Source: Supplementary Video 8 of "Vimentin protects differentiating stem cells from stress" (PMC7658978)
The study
The authors use mouse embryonic stem cells (R1 line), with and without the vimentin gene, to ask what the intermediate filament protein vimentin does in differentiating cells and in cells under protein-folding stress.

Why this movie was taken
It follows vimentin and a misfolding-prone model protein together in live cells under stress. According to the legend, the cells are vimentin wild type and were infected with lentivirus to express an RFP-tagged anti-vimentin chromobody (red, reports vimentin) and VHL-GFP (green, the model misfolded protein). Arsenite (150 µM) was added before imaging began. Single panel, two colours overlaid, no nuclear marker listed. The legend gives 10 min between frames; with 338 frames this would be about 56 h, so the interval is uncertain. No clock or scale bar is visible in the two frames seen. The legend does not name the cell line; differentiating mouse embryonic stem cells are likely. The match to this legend rests on file numbering.

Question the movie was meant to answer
How are vimentin and VHL distributed in cells after arsenite, and does either distribution, or their relation to each other, change with time?

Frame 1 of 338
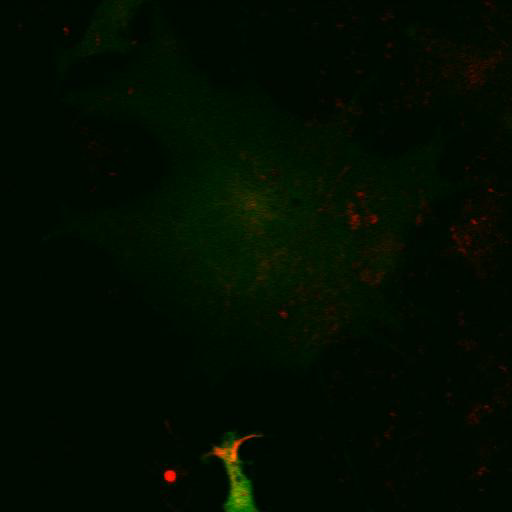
Vimentin normally polymerises into flexible filaments that spread from around the nucleus, and in other cells it can cage misfolded proteins collected near the centrosome. VHL folds stably only with its elongin partners, so overexpressed VHL-GFP leans on chaperones and the proteasome. Arsenite attacks protein thiols and damages newly made proteins, adding to that load. The experiment asks whether VHL then gathers into inclusions, and whether vimentin gathers with it. Because arsenite is already present, this frame is not an unstressed baseline.

The large cell is still widely spread, with tapered protrusions, and most of its VHL remains dispersed through the cytoplasm rather than locked in large inclusions. VHL and the vimentin chromobody are both enriched at one central focus, possibly a juxtanuclear, centrosomal collecting site, although without a nuclear or centrosome marker the thicker cell centre could also contribute. Elsewhere the chromobody signal is mostly grainy and punctate, with little clear filament network. The brightest puncta lack matching VHL and also occur beyond this cell's outline, so some may be RFP in lysosomes or debris rather than vimentin. A narrow neighbour expresses both reporters far more strongly, and its chromobody signal extends into a curved, fibre-like process, consistent with bundled vimentin.

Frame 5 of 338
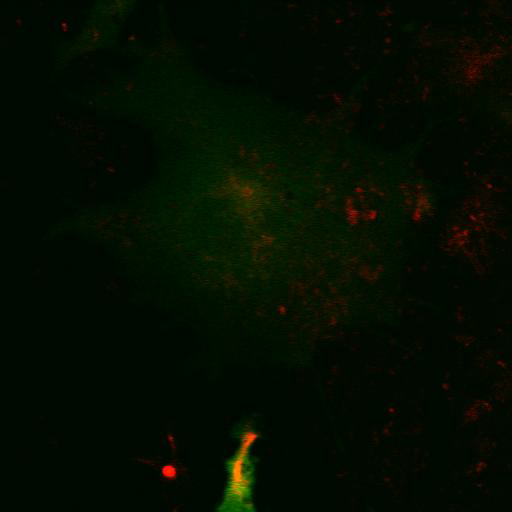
The narrow neighbour is still actively reshaping its front, so arsenite has not yet stopped its motility machinery. Its forked, vimentin-rich processes are repeatedly rebuilt and then give way to a single stalk, from which a small fan carrying VHL but little chromobody signal spreads ahead. VHL probably fills the new protrusion as soluble protein, while the vimentin bundles stay behind it. In other cells, Src signalling breaks vimentin down at the cell edge as a lamella forms (PMC6755999), which would fit here.

In the large cell, the central vimentin focus looks more compact and brighter, but chromobody signal rises after the first frame across the whole field, including debris outside the cells, so this need not mean that vimentin is condensing. VHL around it remains diffuse, without a distinct inclusion. A chromobody-bright cluster builds at the cell's edge over the later frames, largely without matching VHL; it could be vimentin, lysosomal RFP or material from an adjacent cell. One nearby protrusion thins, but the cell stays spread.

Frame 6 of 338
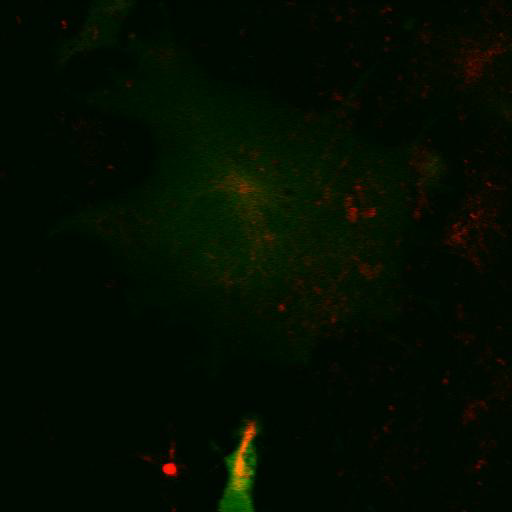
The narrow neighbour has largely given up the fan at its front, and its vimentin now reaches almost to the tip. The chromobody-labelled bundle extends straight into space the fan occupied one frame earlier, leaving only a faint rim of VHL around it. This fits vimentin polymerising or sliding forward as actin-driven spreading ends, the reverse of the local disassembly suggested before. Further back, VHL fills an angular shoulder with a faint thin process, both poor in vimentin, so protrusion may be shifting to the cell's flank.

In the large cell, vimentin at the central focus is now a looser, elongated patch, so the earlier tightening was not sustained and was probably a fluctuation or focus change. VHL there stays diffuse, without a distinct inclusion. The chromobody cluster at the cell's edge also weakens and spreads, near a faint VHL patch that appears displaced along the margin. That mobility suggests a ruffle or part of an adjacent cell rather than a stable aggregate.

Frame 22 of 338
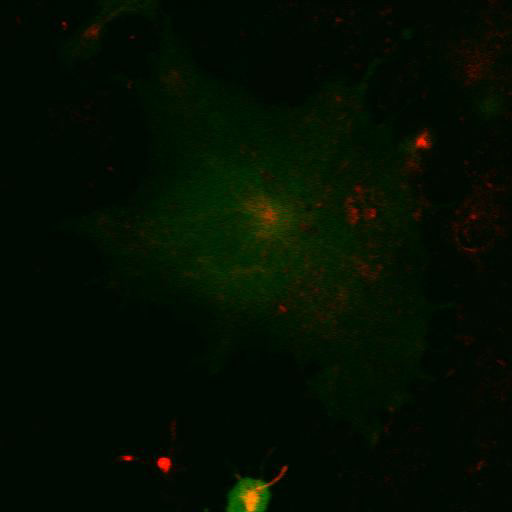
The large cell is drawing its vimentin into one central focus while still spreading. The patch and its trailing arm, which skirted a darker, rounded area that may be the nucleus, give way to a compact focus with short radiating strands. The focus also shifts toward the side where new lamella and tapered protrusions advance. This pattern fits filaments gathered by dynein around a repositioned centrosome, and revises my earlier reading of its tightening as mere fluctuation. VHL strengthens around the focus as a soft halo without a distinct inclusion, so early collection or simply thicker cytoplasm could explain it.

The narrow neighbour retracts and rounds up after briefly re-forming a blunt front. Its vimentin bundle bends into an arc spanning two processes, then concentrates in the VHL-filled body, leaving a thin, curved, VHL-poor process. Soluble VHL probably withdraws with the cytoplasm while bundled vimentin persists.

The chromobody cluster at the large cell's edge brightens into a compact mass, then shrinks, more like a neighbouring cell or fragment than a ruffle.

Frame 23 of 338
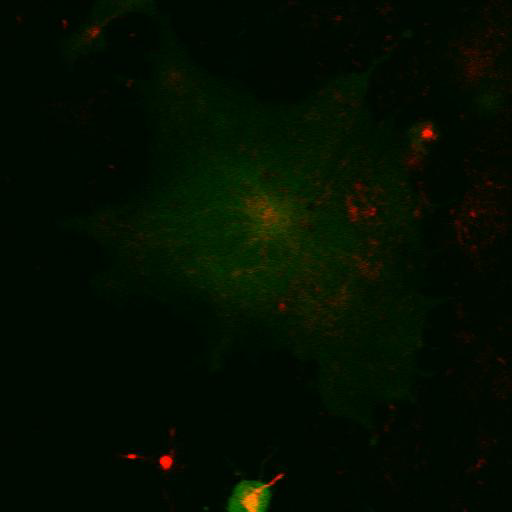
The large cell holds the arrangement it has just reached. Its vimentin focus stays in place with short radiating strands, only slightly looser than one frame earlier, which suggests a stable, probably centrosomal, anchor whose filaments still flex. VHL remains a soft halo grading into the dispersed pool, without a distinct inclusion, so arsenite has not yet visibly pushed it into aggregates here.

The ring-like group of chromobody puncta on one side of the cell also keeps its pattern and lacks matching VHL. It is probably a vesicle cluster, perhaps lysosomes holding RFP, rather than a vimentin cage around VHL.

The narrow neighbour stays rounded, and its vimentin-rich process shortens slightly, continuing its retraction. The chromobody mass at the large cell's edge shifts a little outward with a faint VHL-bearing rim and tail, which favours a small cell or cell fragment.

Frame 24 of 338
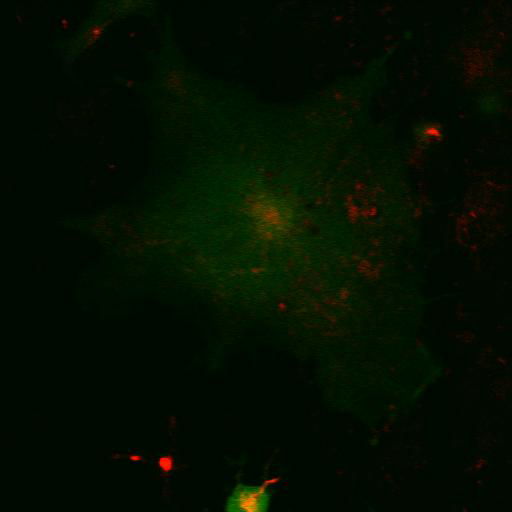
The large cell still pushes its margin outward under arsenite while its vimentin centre stays put. At the lower flank, an angular lamella now extends past the previous edge, outlined by a VHL-bright rim with almost no chromobody signal. This is probably an actin-driven protrusion whose edge has ruffled or folded, so the rim more likely marks thicker cytoplasm holding soluble VHL than aggregation. It resembles the VHL-filled, vimentin-poor fan the narrow neighbour made earlier.

The central vimentin focus keeps its position, though its short strands are less distinct; a slight focus change could account for that. VHL remains a diffuse halo there, and the ring of chromobody puncta still lacks matching VHL.

The rounded neighbour's vimentin process bends without clearly shortening, so its retraction has slowed. The mass beside the large cell flattens into a chromobody-bright crescent with faint VHL to one side, showing that the two reporters occupy different parts of that small cell or fragment.

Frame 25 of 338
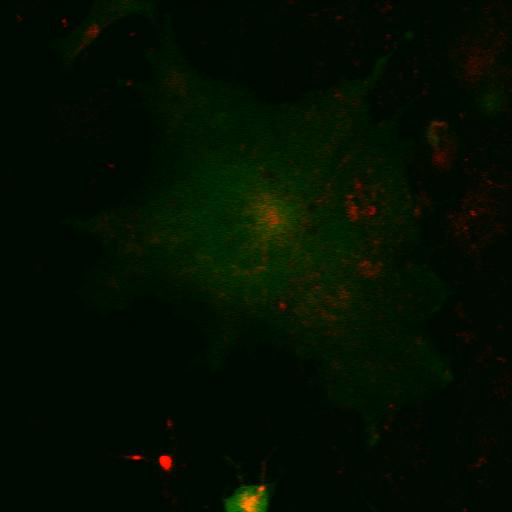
The large cell keeps spreading under arsenite by moving its protrusive activity along the same side. A broad, rounded lamella now fills the margin where only a thin, filopodium-like process projected one frame earlier. It carries dilute VHL with a faint rim and almost no vimentin signal, so actin probably drove it. The VHL-bright rim on the older lamella has faded to a small tip, supporting a transient fold or ruffle rather than aggregation.

The vimentin focus stays anchored, and a strand leading from it toward the lower cytoplasm now looks more continuous, hooking at its end, perhaps a filament bundle flexing into focus. VHL still forms only a halo.

The rounded neighbour resumes withdrawing its vimentin process, now reduced to a bright knob at the cell body, while two thin fibres remain, probably retraction fibres. The small cell or fragment beside the large cell stretches out, and its reporters now partly overlap in a looped rim, so their earlier separation was temporary.

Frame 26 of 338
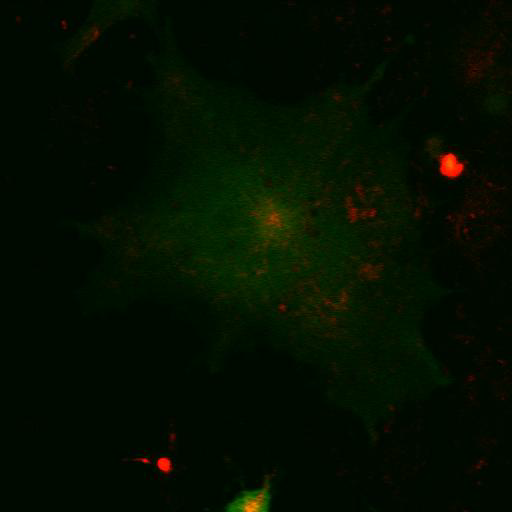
The large cell is cycling its edge under arsenite rather than spreading steadily. The VHL-filled lamella seen one frame earlier has withdrawn to a concave margin with a thin pointed process, probably where adhesion persists. Advancing and collapsing within one interval fits unstable actin protrusion, so my reading of continued spreading was too strong. The vimentin focus stays in place through this, with short strands but a less continuous hooked bundle, and VHL remains a diffuse halo.

The small cell or fragment beside it contracts into a compact, lobed body with a far brighter chromobody signal, leaving a faint VHL-bearing patch behind. New synthesis is unlikely to act so fast; rounding probably concentrates the existing chromobody, although movement into focus could add to this. Its core also carries some signal in the VHL channel, but its brightness makes bleed-through possible.

The narrow neighbour re-extends a VHL-filled taper threaded by vimentin, so its withdrawal was temporary.

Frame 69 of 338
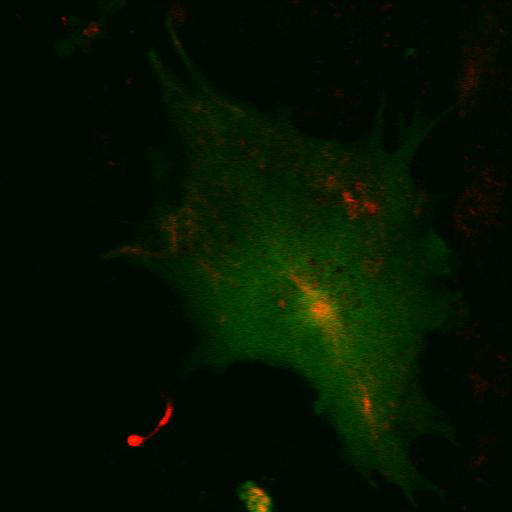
The large cell polarises under arsenite, and its vimentin centre travels with it. The focus I called anchored moves steadily toward the lower protrusion, stretching into a bundle along the cell's long axis. A bright strand later appears inside that protrusion, while the opposite end narrows into thin tails. This suggests the centrosome and its vimentin being repositioned along microtubules as the cell elongates, though the protrusion pulls back somewhat by the end and new lamellae open on its flank.

VHL brightens throughout the cytoplasm, most around the focus, but still forms no distinct inclusion. Continued expression, slower degradation or thickening of a narrowing cell could each explain that. Small VHL-poor spots, probably vacuoles or droplets, travel beside the focus. The chromobody puncta ring barely moves, so it may be adherent debris rather than lysosomes.

The small body beside the cell breaks up and disappears from view. The narrow neighbour ends compact and mottled, possibly dying, with its two reporters partly separated.

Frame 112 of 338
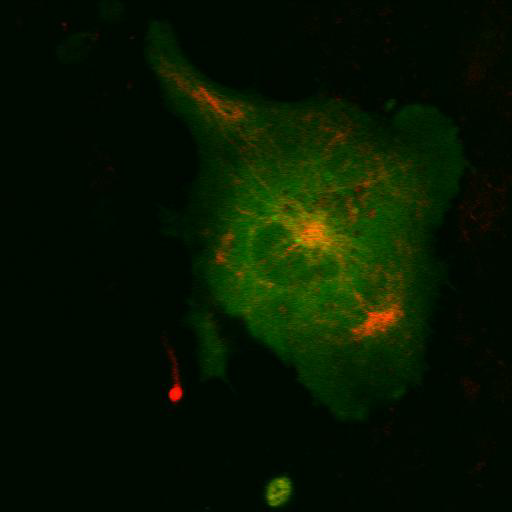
The large cell gives up its elongated shape and rebuilds its vimentin as a perinuclear aster, so my picture of the centre travelling with the lower protrusion held only briefly. As that protrusion shortens and broadens, the focus moves back toward mid-cell and sends out increasingly clear filaments, some curving around rounded, VHL-poor areas, probably a nucleus or nuclear lobes. This fits filaments gathered at a centrosome beside the nucleus, although rising chromobody expression or better focus could also make them clearer.

Vimentin also collects away from the centre. One strand first links the focus to the lower cytoplasm, where loose signal condenses into a dense tangle; another bundle thickens in the opposite tail. VHL is not matchingly concentrated at either site. Around the focus VHL forms a halo, about 1.4 times as bright as its surroundings (which include part of the nucleus). Late in the interval a tiny VHL speck sits between the focus and the nucleus, at the edge of dense vimentin, perhaps a small aggregate.

A cleft in the margin isolates a faint, VHL-bearing strip, probably retracting cytoplasm. The compact neighbour becomes a smooth oval with its reporters mixed, consistent with a dead remnant.

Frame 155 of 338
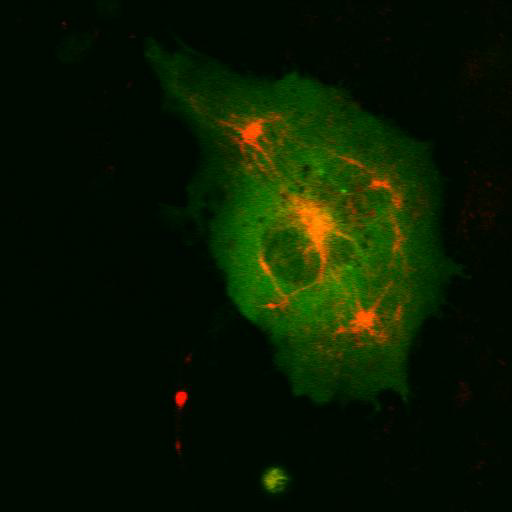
The large cell is bundling its vimentin into fewer, denser assemblies. The fine aster gives way to a thick juxtanuclear mass, which sends arms around the rounded, VHL-poor compartment, almost certainly the nucleus, and a smaller one beside it, perhaps a nuclear lobe. The tail bundle draws inward and condenses into a star; cables link it to the central mass midway, then thin or break. The lower tangle also becomes a star, and a curved bundle consolidates along the flank. Filament crosslinking or altered microtubule transport under arsenite could cause this, as could chromobody accumulation.

VHL remains mostly diffuse, overlapping vimentin at the central mass but not enriched at the outer stars, so vimentin can condense without it. A few tiny VHL specks come and go near the nucleus and vacuoles, outside the brightest vimentin; these may be small aggregates.

The lower edge extends, then retracts, so actin-driven motility persists.

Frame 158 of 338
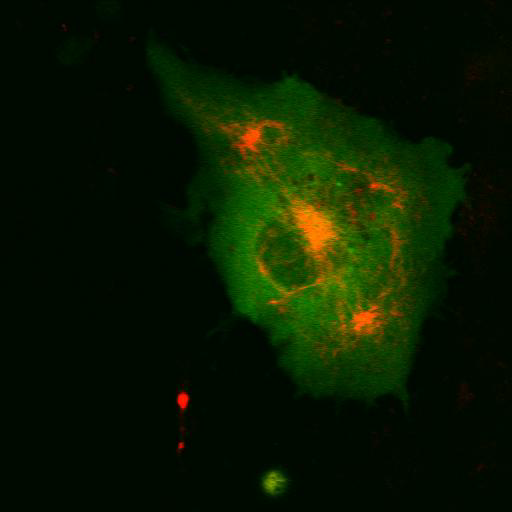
The large cell keeps its three vimentin centres but rearranges the filaments around them. The juxtanuclear mass fills out into a compact body while its arm along the inner side of the nucleus fades; the arms on the opposite side and beneath the nucleus persist. Fine cables reach from the tail star toward this mass again, so their earlier loss was not permanent. The lower star loosens, and the flank bundle separates into shorter pieces. Filament sliding or bending could do this, though some fading is probably bundles leaving the focal plane.

The upper flank meanwhile pushes out a rounded, VHL-filled and vimentin-poor lamella, whose edge then turns uneven, consistent with continuing actin-driven protrusion.

VHL still overlaps vimentin only at the central mass. One tiny VHL speck persists throughout, drifting slowly outside dense vimentin, so my "come and go" does not fit every speck; this one may be a small stable aggregate that vimentin has not enclosed.

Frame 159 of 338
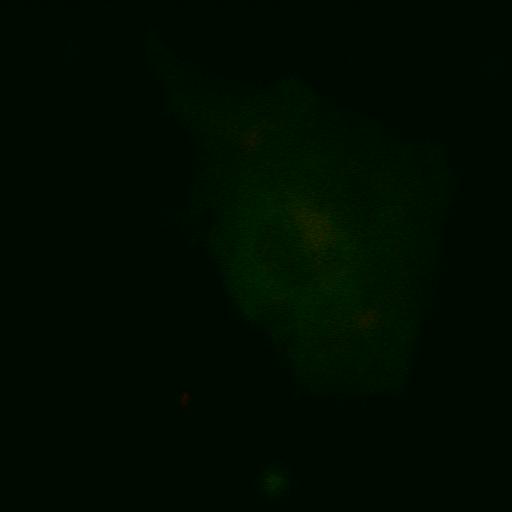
The large cell keeps its organisation over this interval; the near-total loss of signal is not a biological change. VHL and the chromobody dim together, and so do the dead remnant and the debris outside the cell, which points to reduced illumination or detection, or a fade in the video, rather than degradation, bleaching of one reporter or cell death.

What remains detectable shows the juxtanuclear vimentin mass and both outer stars in their previous positions, the nucleus still standing out as a VHL-poor area, and the spread outline essentially unchanged. VHL still fills the cytoplasm, densest around the nucleus, and overlaps vimentin most clearly at the central mass. The cell has therefore not rounded up or collapsed its vimentin centres.

The finer cables, flank bundles and tiny VHL speck fall below what this frame can resolve, so their absence cannot be read as filament disassembly or aggregate clearance.

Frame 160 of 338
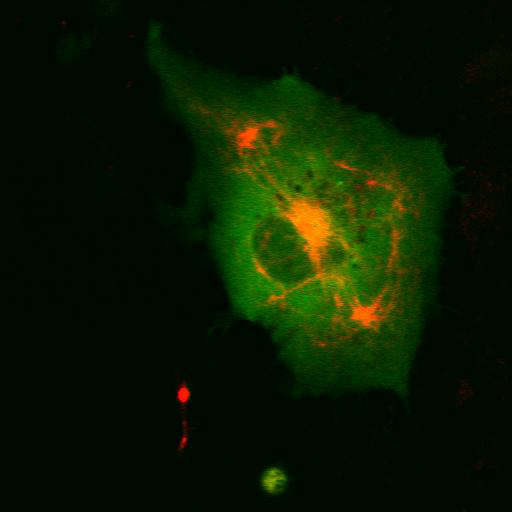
The large cell has carried its vimentin network intact through the dim interval. VHL and the chromobody return together at once, with the three vimentin centres and cell outline essentially where they were, far too quickly for protein resynthesis or filament reassembly. This confirms that the signal loss was technical.

The fine architecture can be read again. Cables link the tail star to the juxtanuclear mass, arms skirt the nucleus, and a discontinuous flank bundle curves toward the lower star, whose short rays are distinct. The centres therefore still look like parts of one connected filament system, perhaps held by crosslinking or microtubule-based transport, rather than isolated aggregates.

VHL overlaps vimentin most at the central mass, where thicker cytoplasm could contribute, but is not matchingly enriched at the outer stars. A tiny VHL speck is again visible near the vacuoles, outside dense vimentin, so the probable small aggregate was probably not cleared. Short spikes at the margin suggest actin-based protrusions or remaining adhesions.

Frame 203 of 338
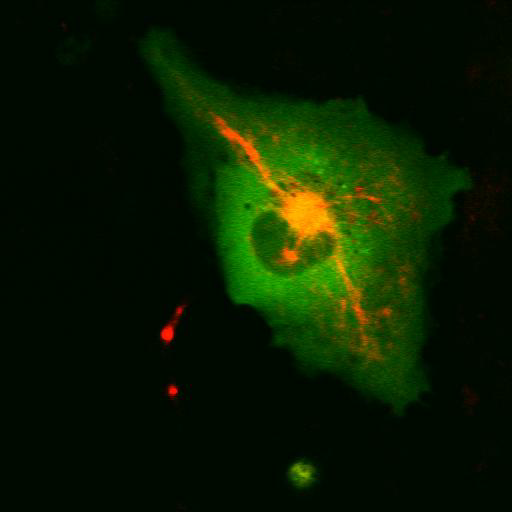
The large cell draws its vimentin into one polarised system: a rounder juxtanuclear mass with cables running into both ends of the cell. The tail star slowly stretches into a rod that joins the mass, while the lower star loosens around mid-interval and becomes a strand toward the lower protrusion. The flank bundle breaks into fragments. The outer stars were therefore remodelable filament tangles, not fixed aggregates; motor transport along microtubules or tension as the cell elongates could align them.

The nucleus now looks like a single kidney-shaped body cupped around the mass, supporting my guess that the smaller compartment was a lobe. The arm beneath it shifts across the nuclear area and shortens to a knot, probably lying over or in a fold of the nucleus.

In other cells, aggresomes indent the nucleus similarly within a vimentin cage. Here vimentin fills the mass, VHL overlaps it without a distinct core, and VHL specks remain outside. The lower lamella fans out, then retracts, and a cleft opens and closes, so motility continues.

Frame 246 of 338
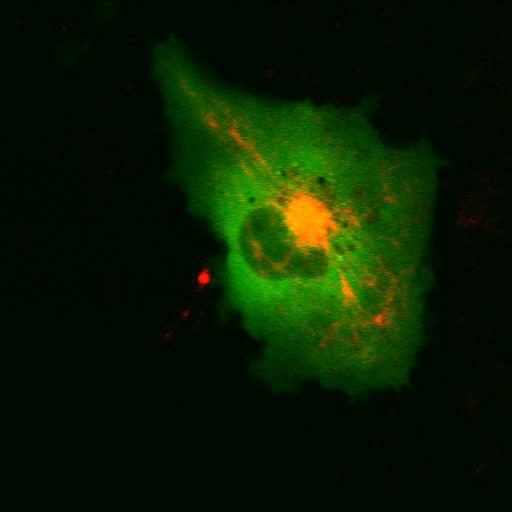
The large cell keeps its juxtanuclear vimentin mass compact while the outer vimentin remains in flux, so the end-to-end polarised system I described was temporary. The tail rod first thins and frays, then persists as fine, roughly parallel strands. The lower strand branches, gathers into a star, becomes a tapered bundle joined to the mass, then shortens beside a small separate focus. Such reversals suggest filaments sliding and re-bundling, perhaps through microtubule motors, while a probable centrosomal anchor retains the mass.

The knot at the nucleus opens into an arm between two lobes, then thin strands crossing the nuclear area as the kidney shape returns. Filaments are probably lying in a fold or over the nuclear surface.

VHL still overlaps the mass without a distinct core, and tiny specks remain outside it, so prolonged stress has not produced a clear vimentin-caged inclusion.

The lower taper is replaced by a broad, vimentin-poor lamella, showing continued motility. The dead remnant disappears early, probably detached, while a chromobody-bright fragment moves toward the cell's edge, perhaps pulled by a thin tether.

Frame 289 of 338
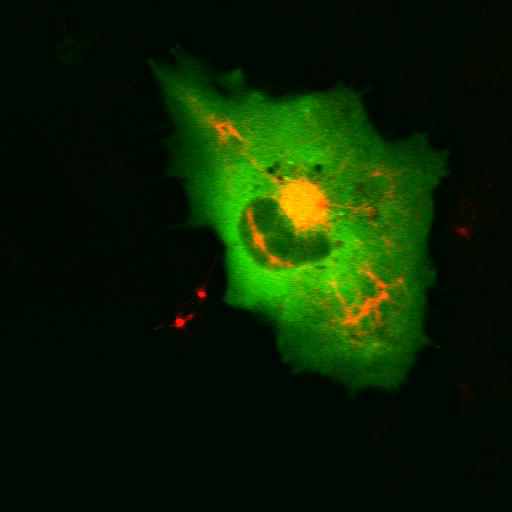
The large cell again dissolves and rebuilds its outer vimentin while its juxtanuclear mass persists, rounding and losing much of its frayed fringe. The lower bundle first breaks into dispersed pieces, a thin loop then appears, and this thickens through a mesh into a branched network. Tail strands gather into a tangle tied to the mass by a fine cable. Filaments probably slide and re-bundle from existing material, with the mass anchored near the centrosome.

The kidney-shaped nucleus stays cupped around the mass, its notch sharper at the end, suggesting the mass fills or presses into it. The vimentin arc across the nuclear area briefly clumps, then becomes a thick bundle, probably lying in a surface groove.

VHL brightens by about a third both at the mass and around it, so the mass does not gain VHL selectively; it keeps only a modest excess over the adjacent cytoplasm, about 1.2-fold, and the outer network lacks matching VHL. A lower taper extends and retracts, showing that motility continues. The outside fragment neither joins the cell nor stays close, weakening my tether idea.

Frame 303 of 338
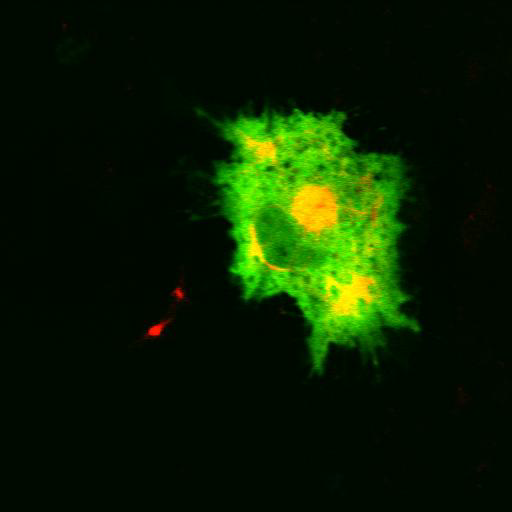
The large cell abruptly loses its spread state and probably enters late toxic decline, ending the steady motility of earlier notes. Little changes at first; then about a quarter of its footprint is lost within three frames (30 min at the stated interval). The edge briefly re-extends before a second retraction leaves spikes and faint retraction fibres where adhesions probably hold. Actomyosin contraction with weakening adhesion would fit.

VHL brightens mainly because nearly the same total signal is packed into a smaller cell, and its smooth pool then becomes a sponge of bright strands and tiny VHL-poor holes. Swollen ER, mitochondria or vacuoles could exclude it, so this looks like cytoplasmic breakdown rather than inclusion formation.

Vimentin's outer network collapses into dense clumps, while the juxtanuclear mass stays round and compact, which suggests more stable packing there. The arc over the nucleus ends along its outer rim, and the nuclear notch flattens, so the indentation depended partly on the cell's shape and tension.

VHL loses its excess at the juxtanuclear mass, from about 1.2 times the adjacent cytoplasm to level with it. This argues against a large VHL store locked in a vimentin cage there. VHL now overlaps the outer vimentin clumps slightly more than before, which trapping or thicker, crowded cytoplasm could produce.

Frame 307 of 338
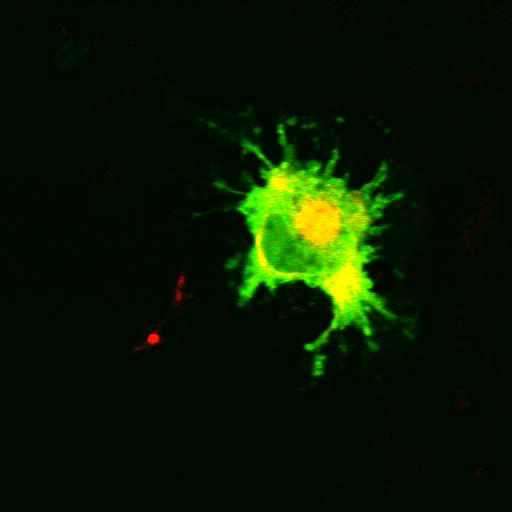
The large cell continues its collapse and is now rounding up, its margin pulling in on nearly every side, fastest after the first step, until about a third of its footprint is lost. It leaves VHL-filled retraction fibres that become beaded, with some pieces apparently cut off. Persisting adhesions probably hold these while actomyosin contracts the body; their beading fits membrane tension or weakening internal support.

The outer vimentin clumps are carried inward with the shrinking cytoplasm, and the lower one compacts into a dense body. The juxtanuclear mass barely changes in size, so it resists the compression. The vimentin arc extends farther along the nuclear rim where the margin has closed in, perhaps pressed there.

VHL's spongy pattern persists in the body, although near-ceiling brightness makes the holes harder to see, so VHL-excluding organelles or vacuoles probably remain. Thickening could explain VHL's stronger overlap with the lower clump and brighter nuclear area. Both reporters' summed signals in the cell fall by roughly a third as it shrinks, most simply because part of the rounding cell leaves the focal plane; some leakage cannot be excluded. VHL still fills the body brightly, which argues against complete rupture.

